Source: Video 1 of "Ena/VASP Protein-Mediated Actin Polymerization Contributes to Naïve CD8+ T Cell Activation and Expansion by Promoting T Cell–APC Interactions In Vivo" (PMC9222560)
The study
The authors use T cells from mice lacking both EVL and VASP (double knockout, dKO), the two Ena/VASP proteins that promote actin filament elongation in blood cells, and compare them with wild-type (WT) T cells in migration, contact with antigen presenting cells, and activation.

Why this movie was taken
It records T cells in a resting lymph node without cognate antigen. WT (red) and dKO (cyan) naive T cells were labelled with different dyes (CellTrace Violet or CellTrace Far Red; colours only identify the genotype) and co-transferred 1:1 into a WT mouse. 24 hours later a popliteal lymph node was removed, kept warm and perfused, and filmed by two-photon microscopy as z-stacks (3 µm steps). Single panel; clock in min:sec, 00:00 to 29:30, about 30 s between distinct frames. Lines are cell tracks over the last 10 min. Scale bar (under the clock) 20 µm. The movie caption says polyclonal T cells; the related figure says OT-I, so this is unsure.

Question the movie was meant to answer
How do WT and dKO naive T cells move in a lymph node without cognate antigen, and do they differ?

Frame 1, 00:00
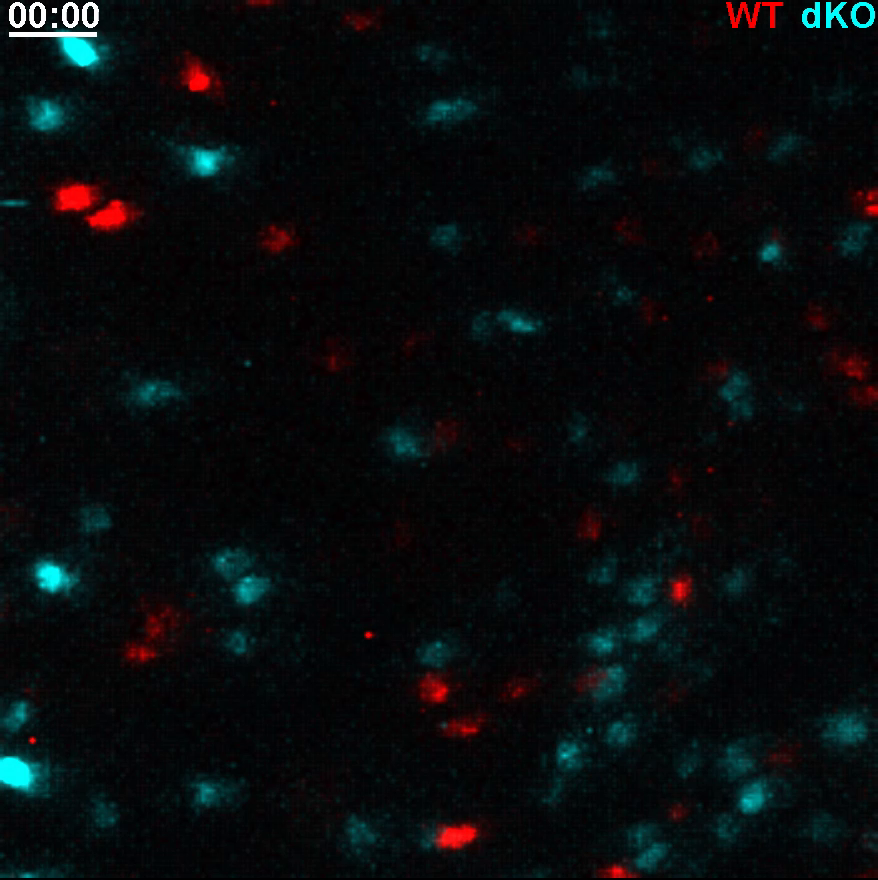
Naive T cells patrol the lymph node by crawling, with no antigen here to stop them. Elsewhere they are known to enter from blood through high endothelial venules, then walk along the fibroblastic reticular network and brush past dendritic cells. CCR7 ligands and actin flow drive this amoeboid walking: Arp2/3 builds branched networks at the front, formins and Ena/VASP proteins elongate filaments, and myosin II squeezes the rear. EVL and VASP bind barbed ends and delay capping, so losing both could weaken protrusion and slow the cells, unless formins or the confining tissue compensate. Putting both genotypes in one node tests this, because they share the same chemokines, stroma and temperature.

At this moment both genotypes are in the node and intermingled, so dKO cells can reach it and persist to 24 hours. Some cells of each genotype are elongated, roughly 10 µm long, suggesting polarised crawlers, while others are rounder. The dark space is probably packed with unlabelled host lymphocytes and stroma. More dKO than WT cells are visible, with several crowded in one patch, but dye detection and local sampling prevent reading this as better homing. No tracks exist yet, so speed and turning are still unknown.

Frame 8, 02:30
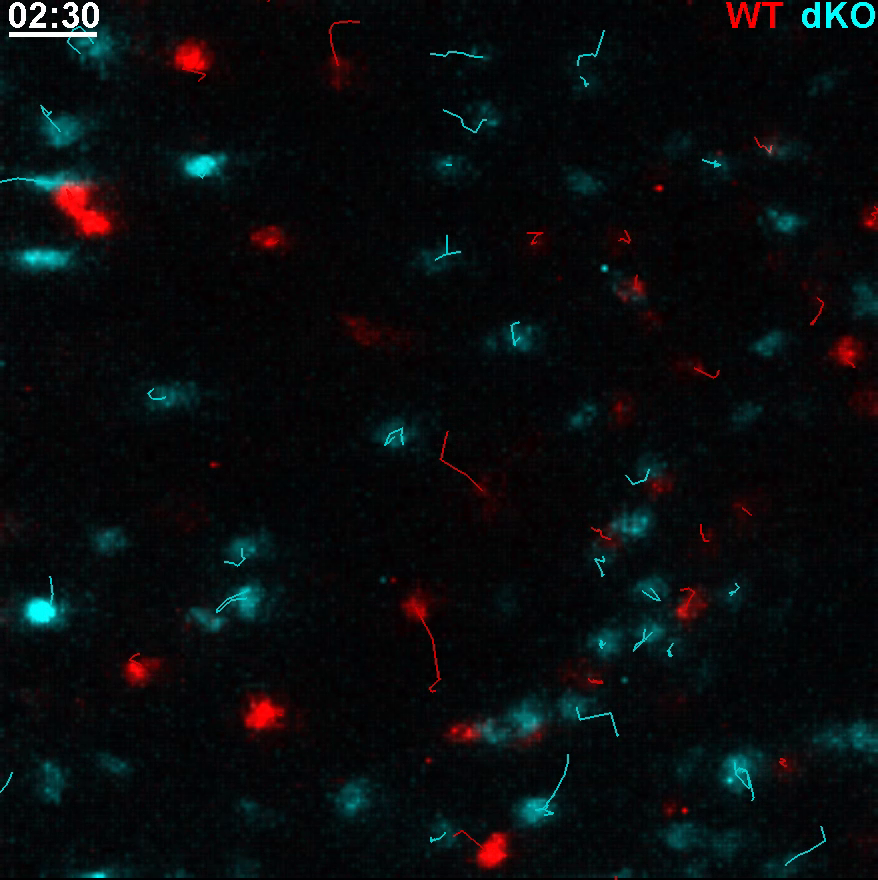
Both genotypes are crawling, and cells of each switch between short runs and near-stops. One WT cell in the lower centre travelled nearly 20 µm net in about 2.5 min, roughly 8 µm/min, on an almost straight path after an initial hook, and another turned sharply and then ran. The dKO cells can run too: one covered about 13 µm before stalling, and another went out several micrometres and then doubled back. Many tracks of both genotypes remain short and kinked.

Runs probably reflect a stable actin-rich front with myosin contraction behind it, and turns a front that collapses and re-forms elsewhere, or stromal steering. EVL and VASP are therefore not essential for polarising or reversing here; Arp2/3 and formins probably suffice. The longest displacements so far include WT cells, but with few cells and minutes this is only a hint of slower dKO movement. One WT cell that brightened in the lower left probably crawled into the imaged depth.

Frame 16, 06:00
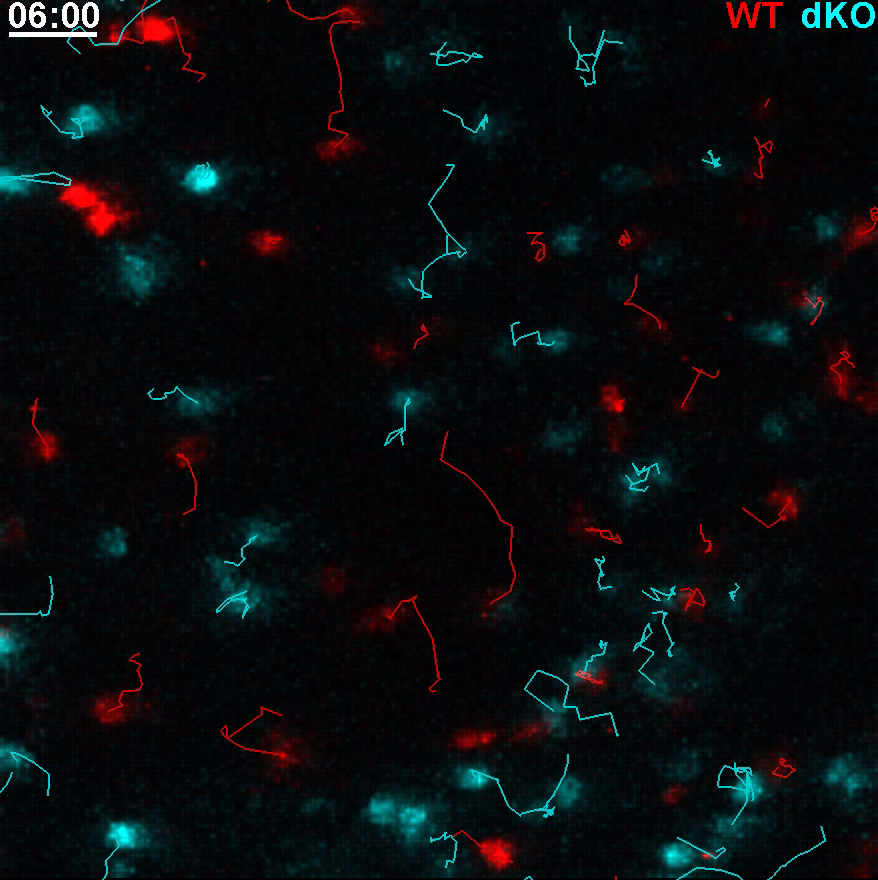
Cells of both genotypes keep alternating between runs, pauses and turns, and the difference may lie in how long a run lasts. One WT cell in mid-field has persisted, curving to a net displacement of about 40 µm in 6 min, so its front has probably stayed stable or re-formed along the same stromal path. Other WT cells broke their runs: the earlier lower-centre runner paused and turned, and a neighbour went out more than 10 µm, then reversed and ran back.

The dKO cells also run fast. The one that had stalled near the lower edge restarted and covered nearly 20 µm, and another in the upper centre moved about as far. This weakens my earlier hint of slower dKO cells: actin assembly without EVL and VASP still supports quick bursts. Many dKO tracks stay coiled, especially in the crowded patch, but WT tracks there are coiled too, so local tissue may contribute. Long, directed paths still look more common among WT cells, though the sample is small.

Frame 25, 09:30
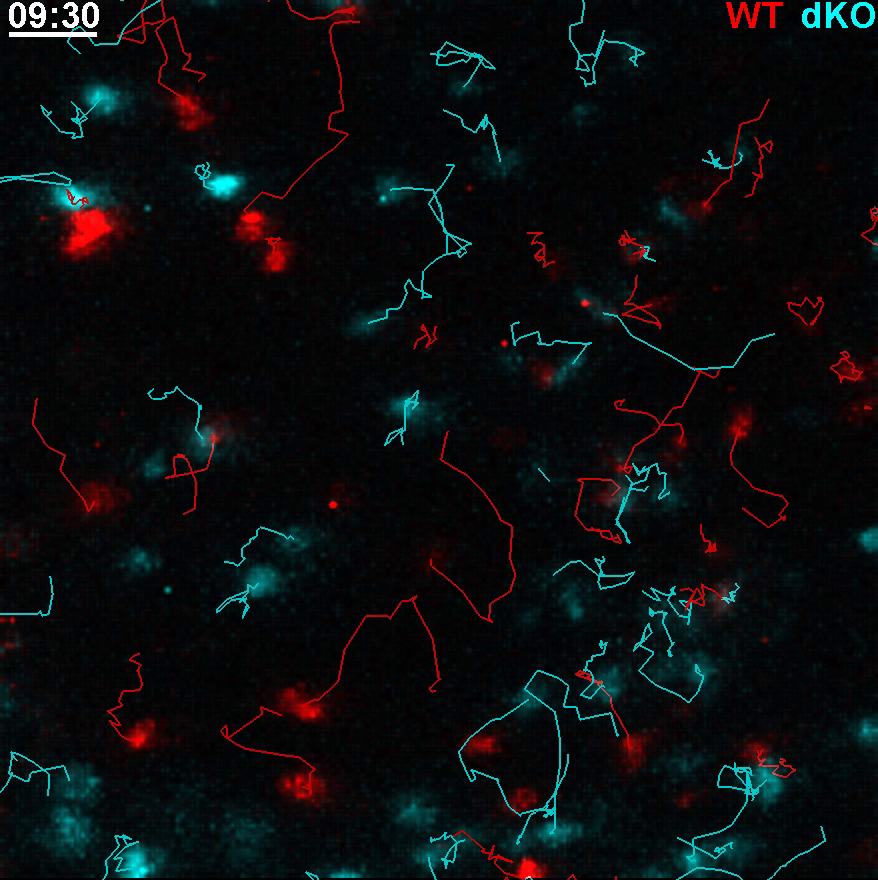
Both genotypes can now be seen making long, fast runs, so losing EVL and VASP does not stop a naive T cell from keeping a productive front for several minutes. One dKO cell to the right of mid-field ran almost 40 µm net in 3.5 min (about 11 µm/min) through one smooth bend, matching or outpacing the best WT cells: the lower-centre runner and an upper one each moved nearly 30 µm. This weakens my earlier suggestion that long paths belong mainly to WT cells. Formins and Arp2/3 probably supply enough actin assembly in this confining tissue, though average speed may still differ.

Persistence also ends in WT cells: the mid-field WT cell swung back on itself, cutting its net displacement to about 30 µm. In the crowded patch many cells stay coiled, but one WT cell left on a straight run, so the tissue there does not hold every cell. In the upper left, a dKO cell moved up against a pair of slow WT cells; this may be a chance encounter, or overlap in depth.

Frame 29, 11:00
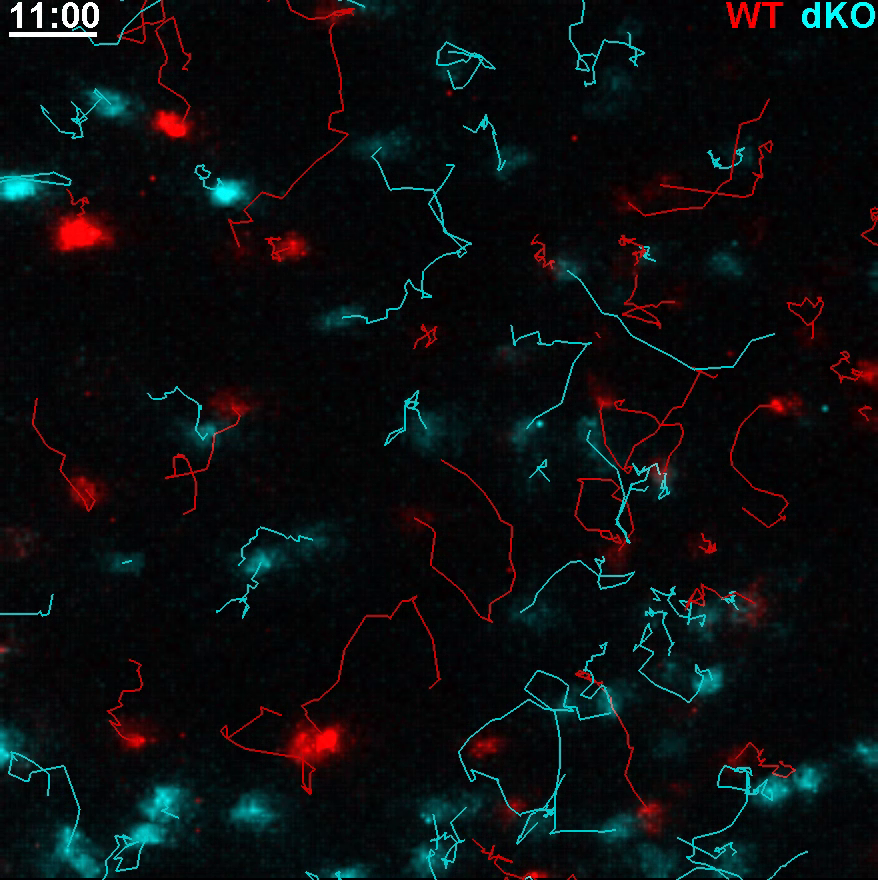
Cells of both genotypes are still searching by brief encounters and fast runs, and nothing here looks like antigen-induced arrest. The dKO cell beside the slow WT cells in the upper left pulled away abruptly, covering about 9 µm in 30 s while the WT cells hardly moved, so a chance encounter, or overlap in depth, now fits better than a lasting contact. Near the lower centre, two WT runners converged, one after reversing; this too could be passing contact or overlap.

The long-running dKO cell right of mid-field continued, reaching almost 50 µm net in about 5 min, and a neighbouring dKO cell turned and ran about 18 µm in 1.5 min. A front built without EVL and VASP can therefore be sustained as well as triggered, probably by formins and Arp2/3. In the upper right, two WT tracks extended in nearly the same direction, perhaps along shared stroma, although one 20 µm step in 30 s may be a tracking error.

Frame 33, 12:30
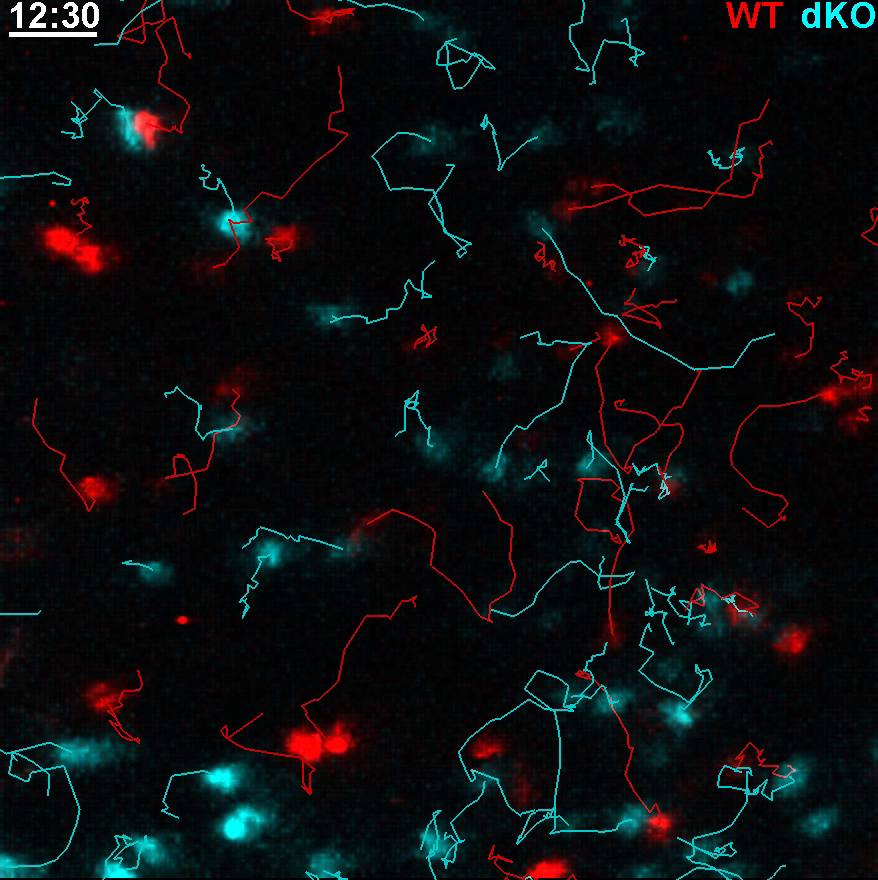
Both genotypes keep searching at similar peak pace, so a motile front can still be maintained without EVL and VASP. The long-running dKO cell right of mid-field turned but kept going, adding about 11 µm in 1.5 min to reach almost 60 µm net, and dKO cells in the lower left and upper centre each ran a further 13–15 µm. Among WT cells, one broke out of a coiled path near the crowded patch and ran about 20 µm, and the right-hand runner added about 12 µm.

The two upper-right WT cells moved another 13–16 µm the same way on near-parallel paths, which strengthens the idea of a shared stromal route, though no stroma is labelled.

Encounters still look short. In the upper left a WT and a dKO cell each moved about 6 µm toward the other and now touch or overlap in depth. The converged lower-centre WT cells are now resolvable side by side but have not left, so whether that contact is passing remains open.

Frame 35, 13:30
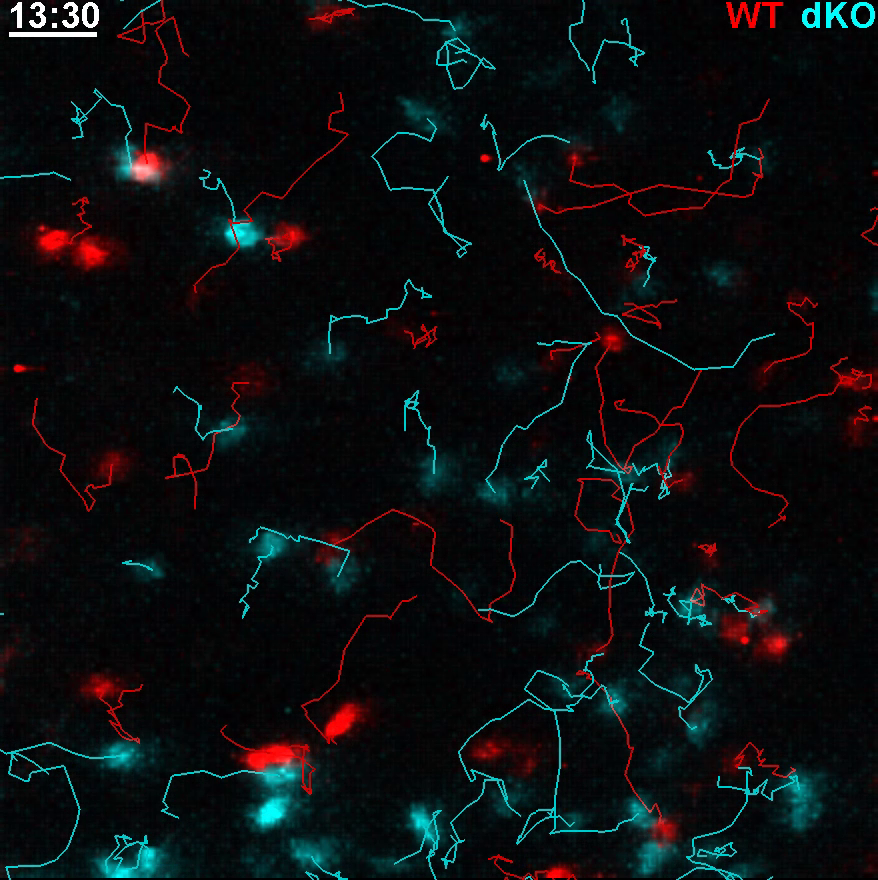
The naive T cells are breaking off contacts within minutes and moving on, as expected of antigen-free search. The two lower-centre WT cells, whose contact was unresolved, have parted: both elongated, and their separation grew from about 7 to 18 µm in a minute. This now reads as a passing encounter or overlap in depth. One of them at once met a dKO cell that had run about 13 µm toward it.

In the upper left, the touching WT and dKO cells moved about 9 µm in the same direction while staying together. They may be in contact or simply sharing a route; either way, the dKO cell kept pace in the same local tissue.

The long-running dKO cell added about 12 µm, reaching roughly 65 µm net, so its front remains productive without EVL and VASP. The two upper-right WT cells now diverge, one turning sharply, so any shared stromal route probably branches, or guides them only loosely.

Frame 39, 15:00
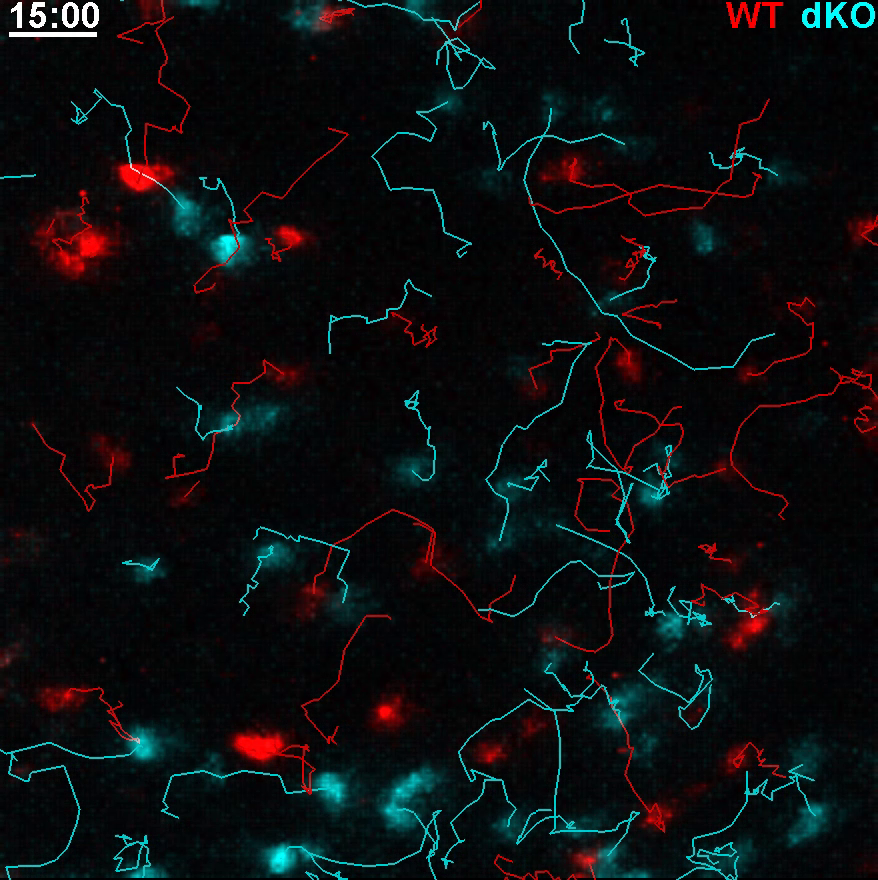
The search is still built from brief meetings followed by separate runs, and here dKO cells do the leaving. In the upper left, the WT and dKO cells that had travelled together split: the dKO cell crossed to the other side and moved about 15 µm away in 1.5 min, while the WT cell slowed. Sharing a route for a while now fits better than a stable bond. Near the lower centre, the dKO cell that had met a WT cell slid past it and left by about 14 µm, although dKO cells crowd there and identities are uncertain. At mid-left, another dKO cell ran about 20 µm and came up against a slow dKO neighbour.

WT cells switch too: the other parted lower-centre WT cell moved about 10 µm, then rounded, probably as its front collapsed. The upper-right WT runners have nearly stopped, one apparently backing up.

The long-running dKO cell added about 17 µm, reaching roughly 70 µm net, so it sustains a front over several minutes without EVL and VASP. The slow upper-left WT pair has broadened into a patch with a third lobe, so another WT cell has probably joined or come into depth; without visible partners, the cause of its slowness is unclear.

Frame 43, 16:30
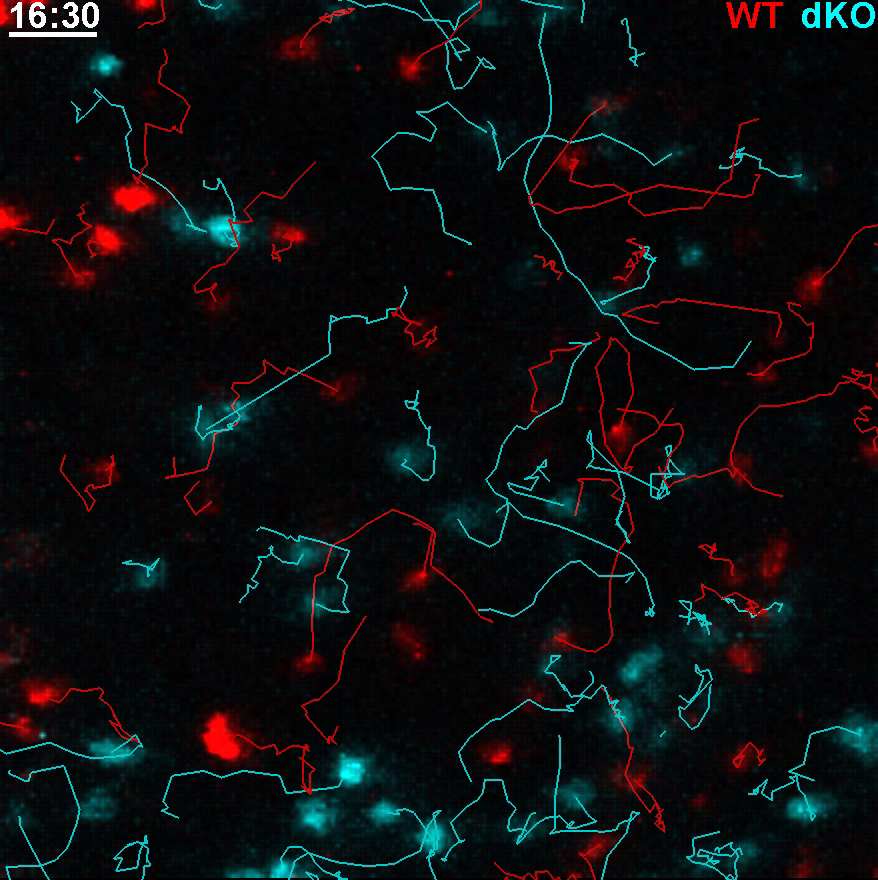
The naive T cells keep dispersing after brief meetings, and even the slow upper-left WT group is now breaking up. It resolves into at least three cells: one moved off about 10 µm, and the other two drift apart from about 6 to 11 µm. This argues against stable, antigen-driven clustering. Lower down, neighbouring WT and dKO cells separate: the WT cell runs about 15 µm, while the dKO cell turns into the place it vacated.

The bright lower-left WT cell shows how a crawler may change direction: elongated at first, it rounds up, then stretches along nearly the perpendicular axis, probably as its front collapses and actin and myosin rebuild polarity.

The long-running dKO cell adds about 22 µm, reaching nearly 90 µm net, against about 17–22 µm for the best clearly visible WT runs. Sustained speed without EVL and VASP is therefore well supported for this cell, though not for the dKO average. The straight dKO segment at mid-left is a link across missing points, but it follows a real crawl: a dKO cell came that way over about 3 min and has now moved past, or over, a slow dKO neighbour.

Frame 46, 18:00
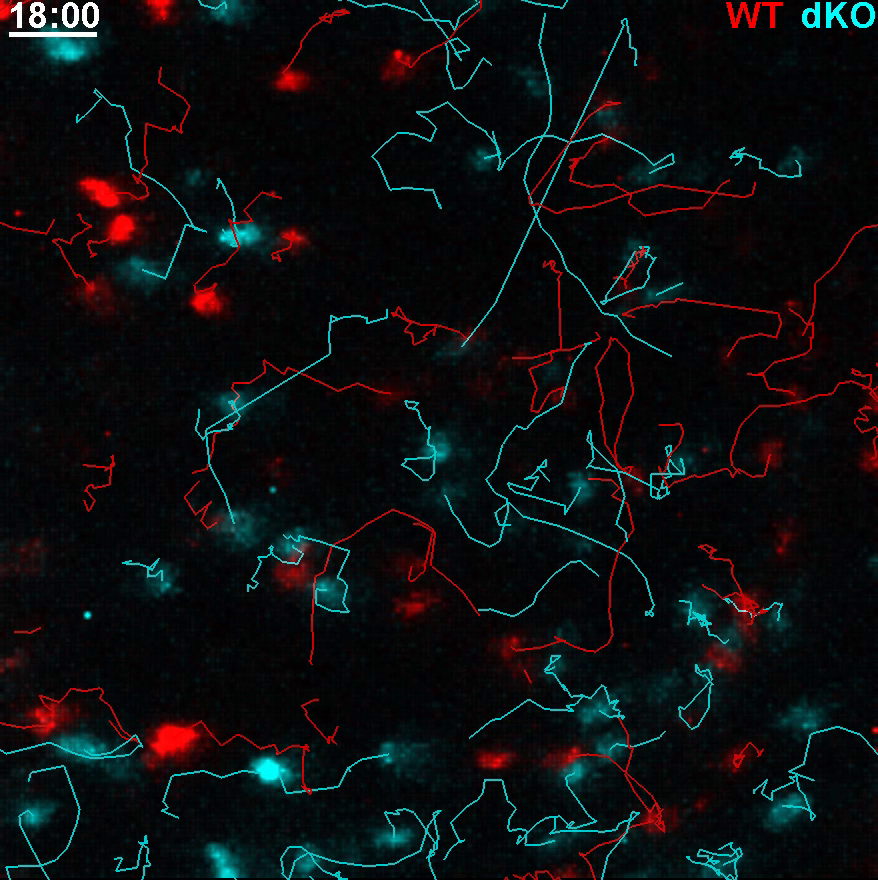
The naive T cells of both genotypes keep exploring without arrest, and fast running without EVL and VASP now shows in more than one cell. At mid-left, one dKO cell, probably the one that had just arrived, pulls away from a dimmer dKO neighbour, covering about 22 µm in 1.5 min (about 15 µm/min). In the lower left, two bright dKO cells head in opposite directions for 12–14 µm each, while several clear WT cells move 10–13 µm. Formins and Arp2/3 probably support these bursts.

The bright lower-left WT cell moves about 10 µm after repolarising, so its rebuilt front was productive. In the upper left, a dKO cell leaves a stalled dKO neighbour by about 15 µm. The two remaining cells of the slow WT group move further apart, from about 11 to 16 µm. The brighter of them is passed by the WT cell that had earlier travelled with a dKO cell, and these two slide past each other about 10 µm apart.

The long-running dKO track ends near the upper edge, so that cell probably left the imaged volume. The new straight dKO line implies about 70 µm in 30 s, almost certainly a tracking error.

